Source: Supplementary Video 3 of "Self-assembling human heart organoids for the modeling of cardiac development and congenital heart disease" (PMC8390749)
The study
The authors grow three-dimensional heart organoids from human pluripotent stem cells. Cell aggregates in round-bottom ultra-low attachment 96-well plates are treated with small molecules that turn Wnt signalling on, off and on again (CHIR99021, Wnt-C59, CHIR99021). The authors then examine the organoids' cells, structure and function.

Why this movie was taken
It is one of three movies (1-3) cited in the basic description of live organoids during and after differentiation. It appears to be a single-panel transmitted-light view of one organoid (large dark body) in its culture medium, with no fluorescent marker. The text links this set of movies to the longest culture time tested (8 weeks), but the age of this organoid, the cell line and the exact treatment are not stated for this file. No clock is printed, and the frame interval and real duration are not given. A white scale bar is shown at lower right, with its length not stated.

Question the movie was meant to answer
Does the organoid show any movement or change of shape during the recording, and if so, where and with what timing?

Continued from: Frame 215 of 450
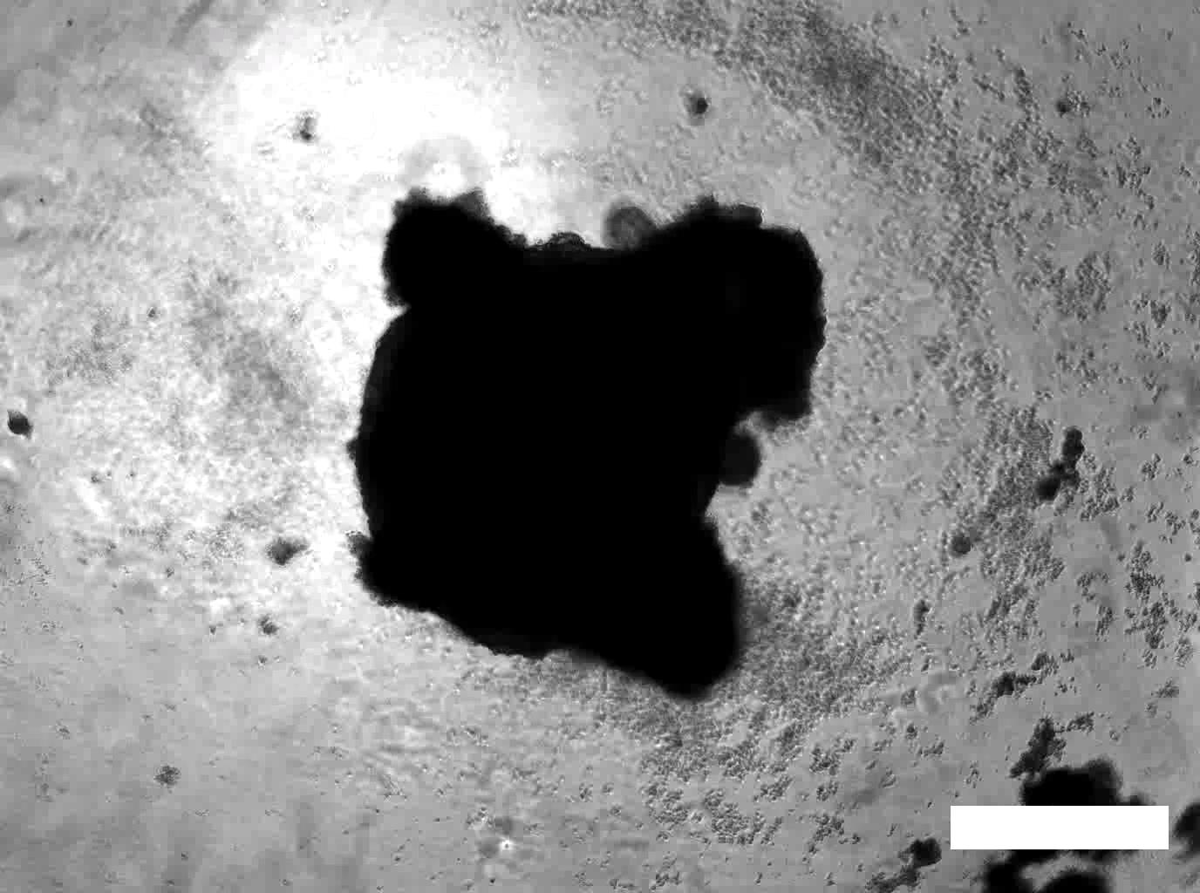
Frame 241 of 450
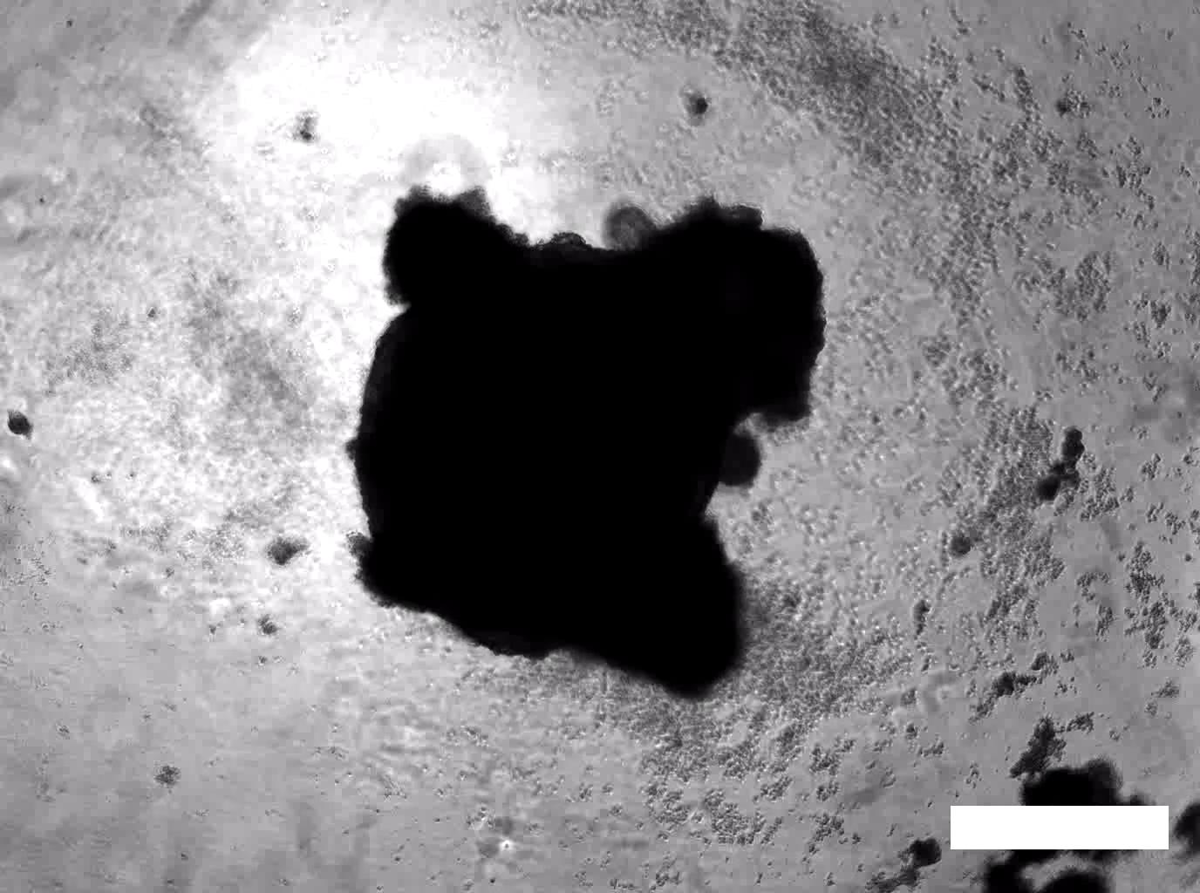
The organoid beats twice in this stretch. It rests until frame 219, shortens at frames 220–221, swings past rest, settles, and shortens again at frame 237. Each time the lower-right lobe draws inward, the upper-left lobe dips and the margin between the upper lobes sinks slightly. By frame 239 both lobes have passed rest the other way, with the extreme at frame 240, and at frame 241 they are returning but not yet home: the upper-left lobe is still a little high and the lower-right lobe a little far out.

Contractions at frames 205, 221 and 237 are about 16 frames apart, matching the earlier beats, so the rhythm has held without a visible pause. The matching deformation suggests that the same coupled cardiomyocytes are recruited each time, probably by spontaneous pacemaker activity. Between the two beats the lobes return to their resting positions, so relaxation is complete at this pace and there is no visible fatigue.

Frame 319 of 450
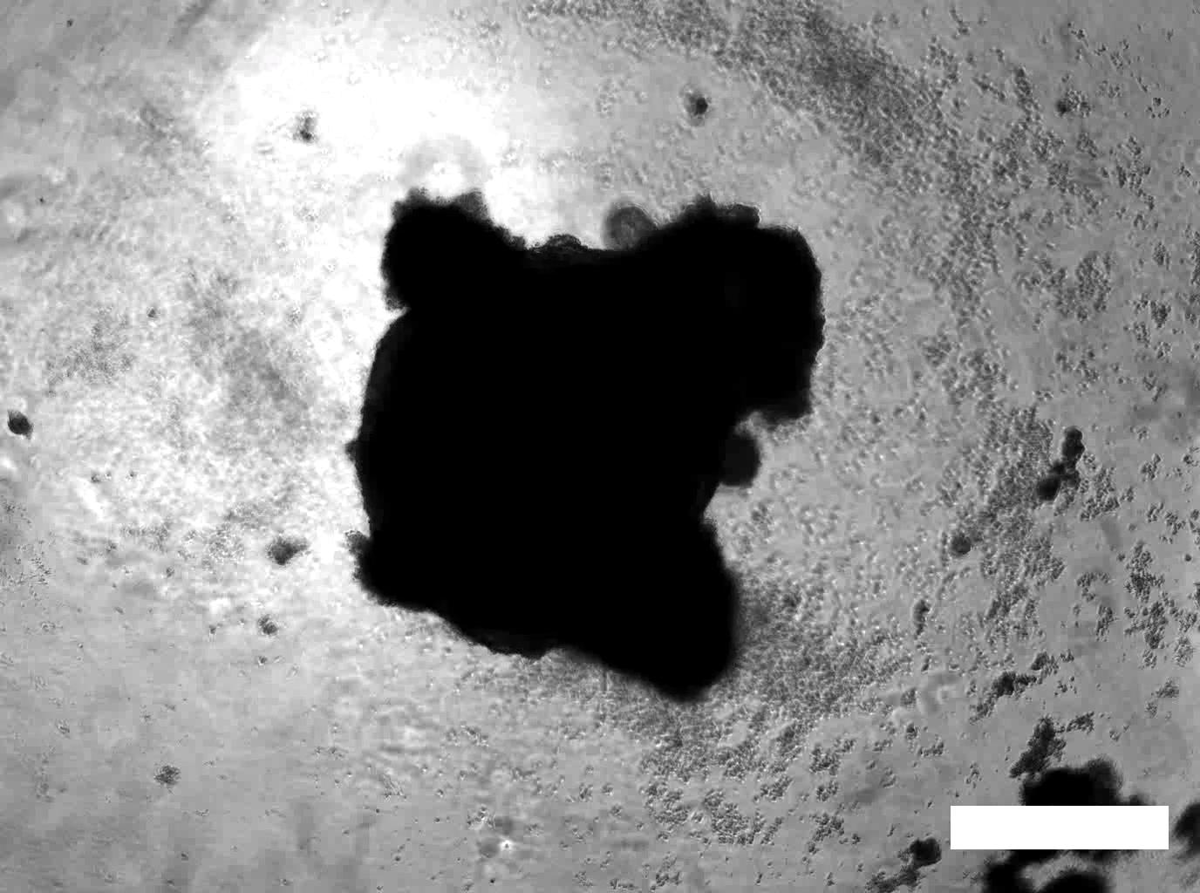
The organoid beats five more times, at frames 253, 269, 285, 301 and 318, and frame 319 catches the last of these early in relaxation. At frame 318 the lower-right lobe was fully drawn in and the upper-left lobe fully dipped. One frame later the upper-left lobe is almost back at its resting level, while the lower-right lobe has recovered only part of the way. The notch bud, most of the left flank and surrounding particles scarcely move.

The intervals are 16 or 17 frames throughout, with no skipped or extra beat. That regularity fits a single dominant pacemaker whose diastolic depolarisation takes about the same time each cycle, and its impulse probably reaches the whole working muscle every time. The unchanged deformation suggests that the same muscle is still being recruited. The later release of the lower-right lobe is seen again here; slower relaxation there, later activation, or a heavier mechanical load could each explain it.

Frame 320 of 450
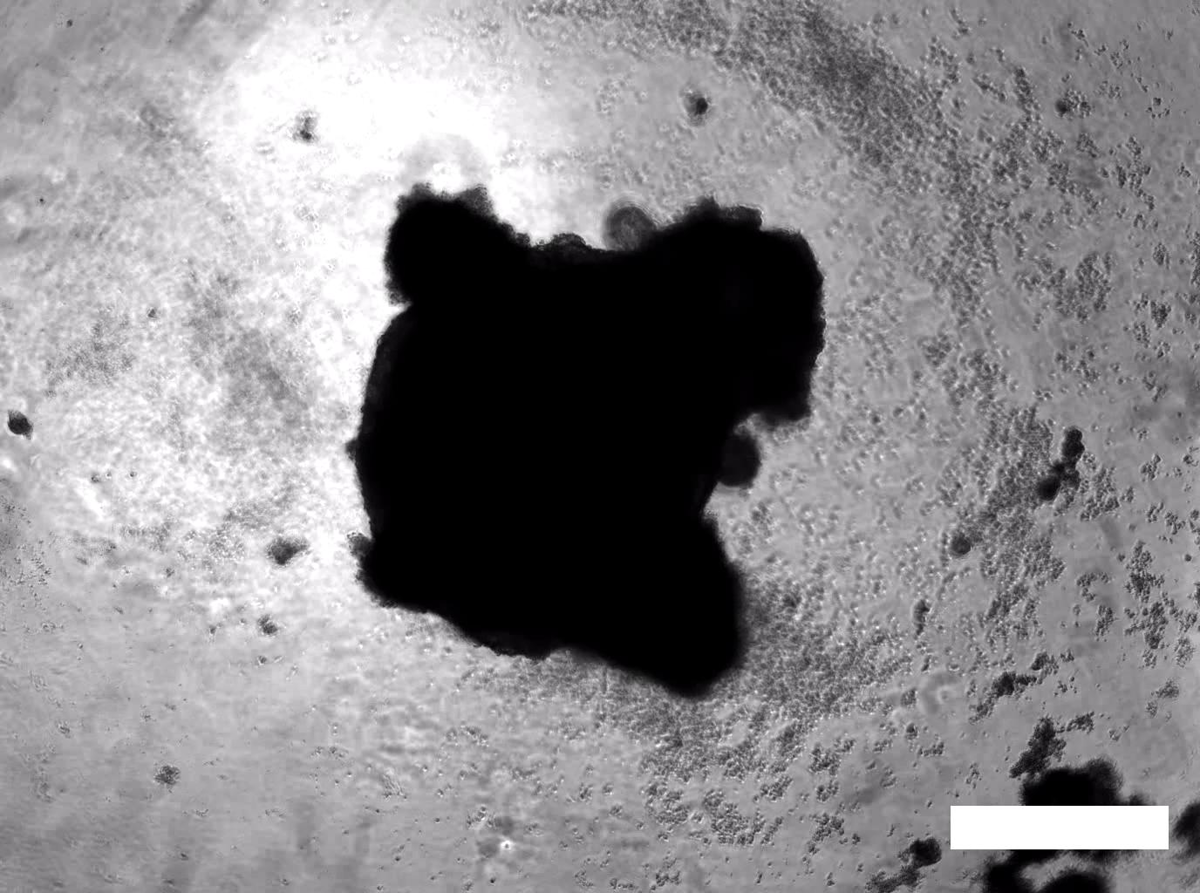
The organoid carries its relaxation through rest and out the other side. In this one frame the lower-right lobe swings from slightly drawn in to slightly beyond its resting position, and the upper-left lobe lifts well above rest and tilts back toward the body. The notch bud and surrounding particles scarcely move, so the movement is again within the organoid.

This repeats the step from frame 189 to 190, with the same lobes, directions and abruptness. Calcium removal and recoil therefore seem about as quick as in that earlier beat, although one-frame sampling would miss modest differences. The upper-left lobe is again the farther past rest. A passive return should carry each lobe back only to where it started, so something besides simple elastic recoil probably lifts this lobe: a second muscle region acting later, fluid shifting in hidden chambers, or rocking of the whole mass. How far the swing goes is not yet shown.

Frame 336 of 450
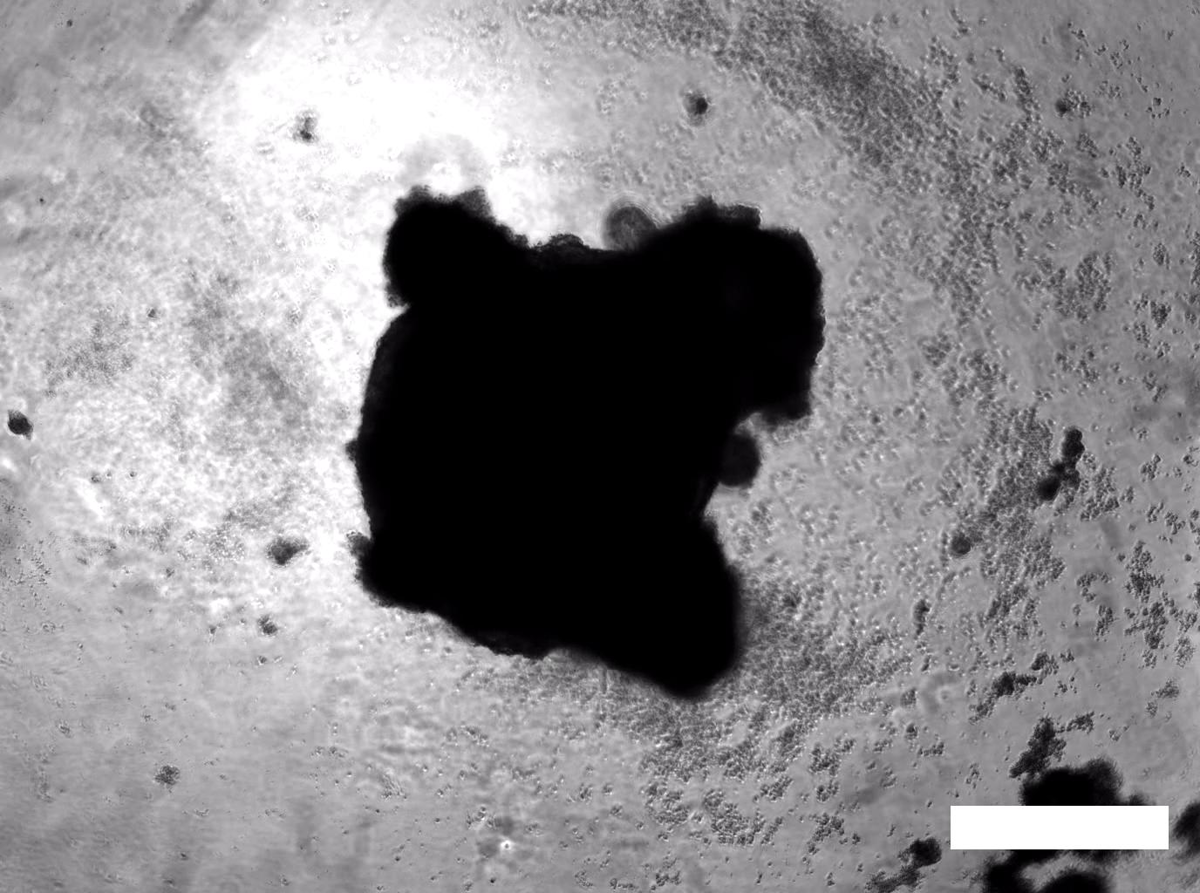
The organoid settles from one beat and then contracts and releases again. Both lobes reach their farthest point past rest at frame 321, return by about frame 325 and hold still to frame 333. At frames 334 and 335 the lower-right lobe draws in and the upper-left lobe dips, 16 to 17 frames after the previous shortening. Frame 336 catches the release, with the upper-left lobe already above rest and the lower-right lobe just back at its resting position. The notch bud and particles stay put.

The swing past rest and the slower return belong to every beat examined. I earlier allowed plain elastic recoil a part in this, but soft tissue in fluid is strongly damped and should not ring, so inertia is a weak explanation. More probably, muscle regions in the opaque core shorten and relax at different times, pulling the lobes first one way and then the other. Slow creep of stretched matrix could shape the return but would not by itself push a lobe past rest. Calcium or voltage imaging would be needed to tell.

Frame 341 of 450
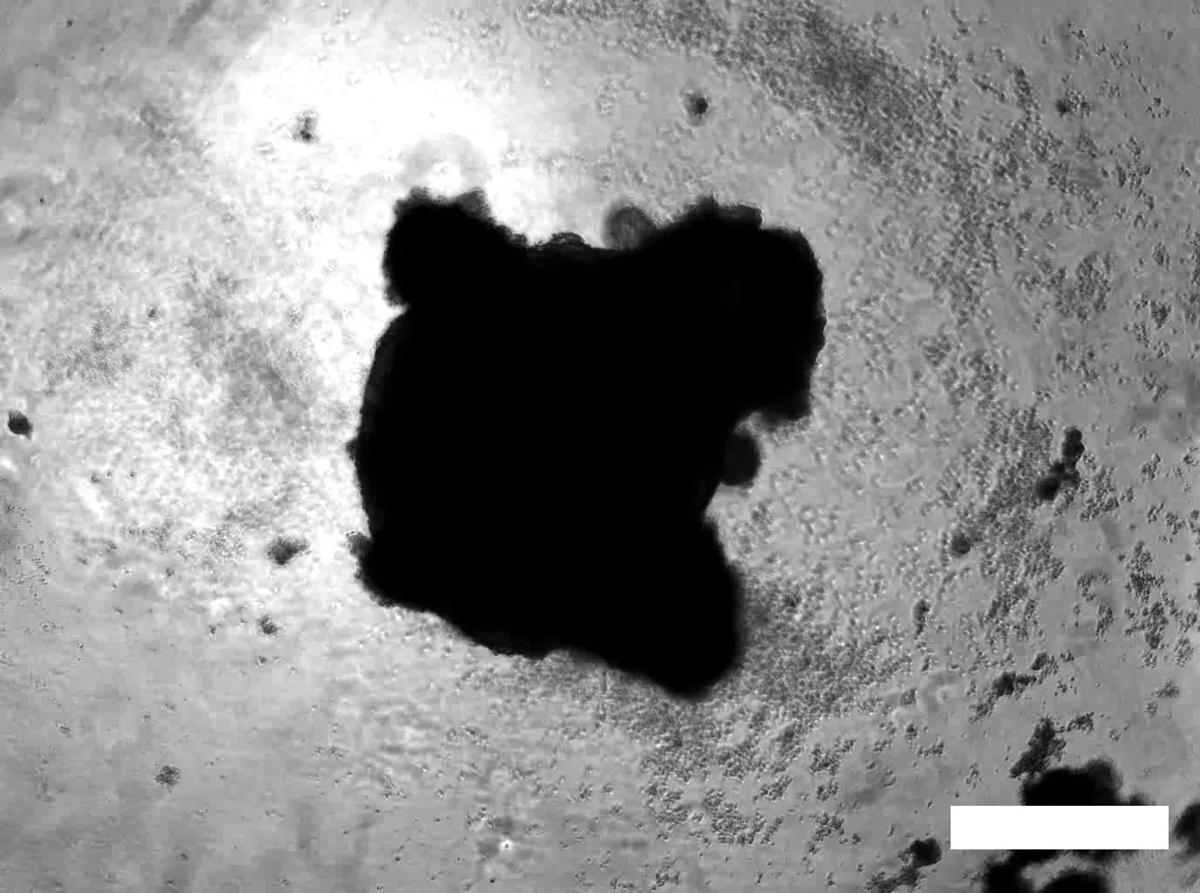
The organoid finishes this beat: the upper-left lobe rises to its highest point above rest at frames 337 and 338 while the lower-right lobe moves to its outermost, and both drop back to within a trace of rest by frame 341. The notch bud and surrounding particles hold their positions.

The height reached matches that of earlier beats, so each cycle repeats the whole sequence, shortening and then opposite swing, without change. The outline is slightly larger in area during the swing than at rest. The main pull has therefore ended by then, although a second region could still be pulling within the mass. The working cardiomyocytes are probably returning to low cytosolic calcium as the lobes come home, but this view reports neither calcium nor voltage. With shortening at frames 318 and 334–335, the next contraction should come near frame 351.

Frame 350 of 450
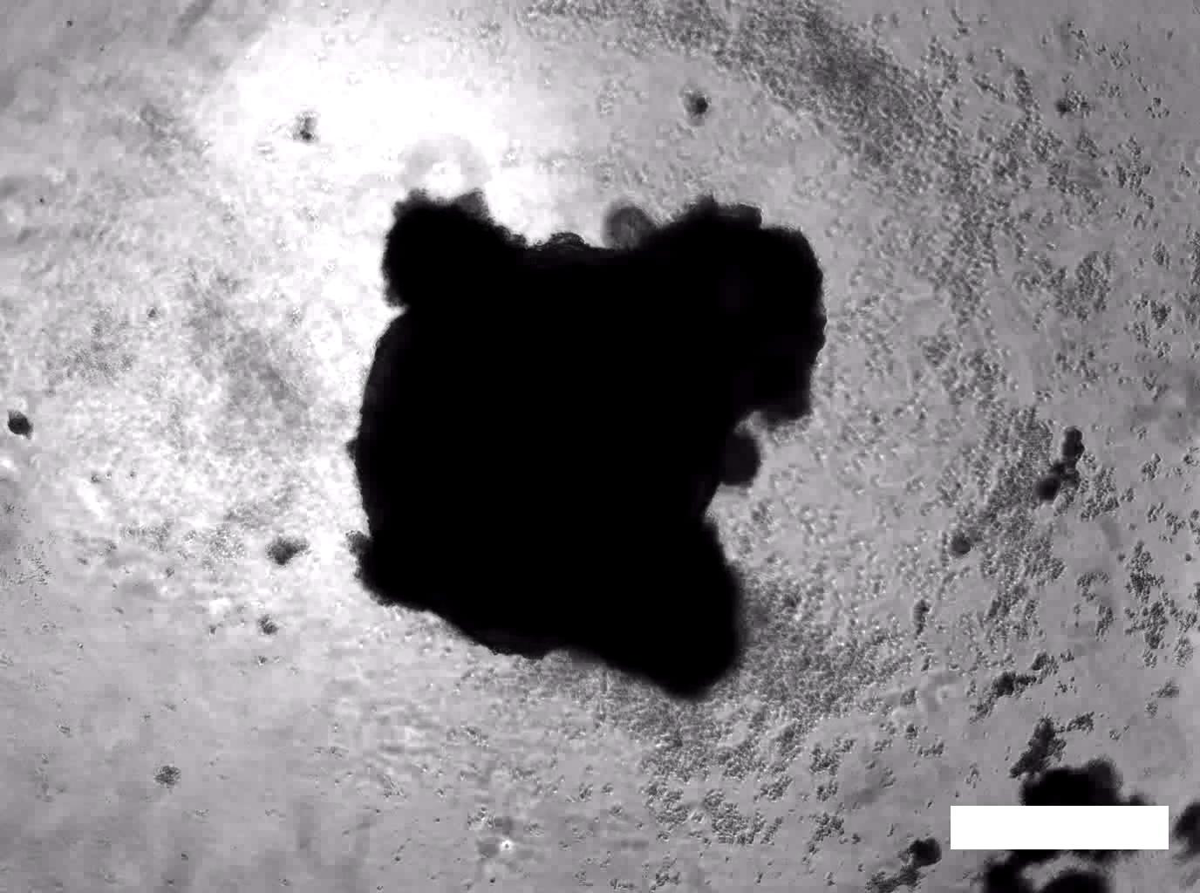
The organoid is in mechanical rest, and no full contraction appears between frames 341 and 350. After a last trace of settling, both mobile lobes, the margin between the upper lobes, the notch bud and the flanks keep their positions to about frame 349. At frame 350 the upper-left lobe dips very slightly, which may be the first sign of the next beat, while the lower-right lobe has not moved. The slightly paler dark tissue at frame 350 is a change in image tone without any displacement, so it does not indicate thinning.

This is the quiet half of the cycle, about 15 frames after the last shortening, and a beat is due at about frame 351. The muscle holds its relaxed length without visible drift, so there is no sign of tone building beforehand. This fits working cardiomyocytes that stay relaxed until triggered, probably by pacemaker-like cells whose slow depolarisation produces no visible movement.

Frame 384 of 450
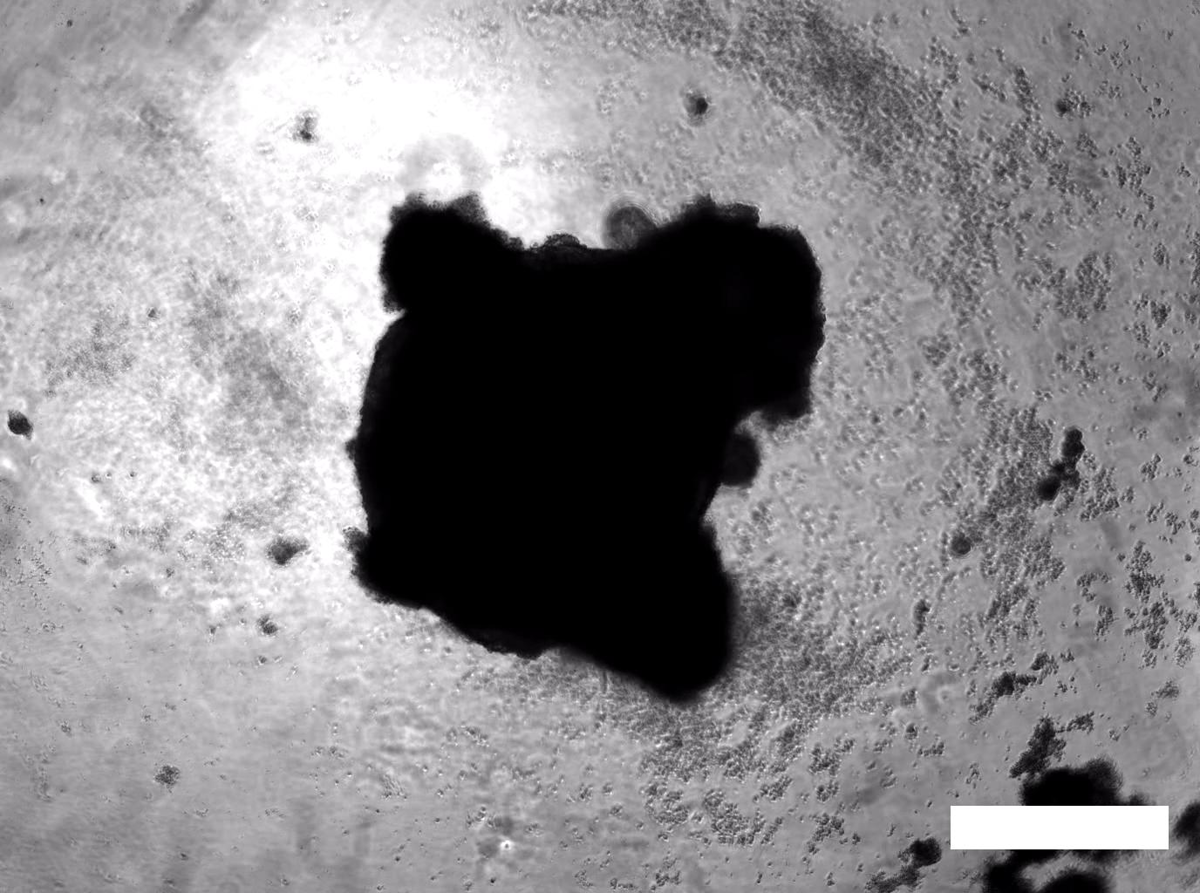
The organoid contracts three times in this stretch, at frames 351, 367–368 and 384. The first arrives when the 16-frame rhythm predicts, directly after the slight dip at frame 350. Each time the upper-left lobe dips and leans outward as the lower-right lobe is drawn in. Within two or three frames both have swung past rest, the upper-left lobe farther than it had dipped, and they then ease into position and hold. At frame 384 the tissue is shortened again; its recoil is not yet shown.

One steady pacemaker focus probably drives coupled cardiomyocytes here. Lobes are visibly pulled in for about two frames of each cycle, move back past rest and return for about five or six, and lie still for the rest. The stillness gives time for calcium stores to refill and excitability to recover, which is probably why each beat looks like the last. The large opposite swing still fits staggered contraction and relaxation better than passive creep alone.

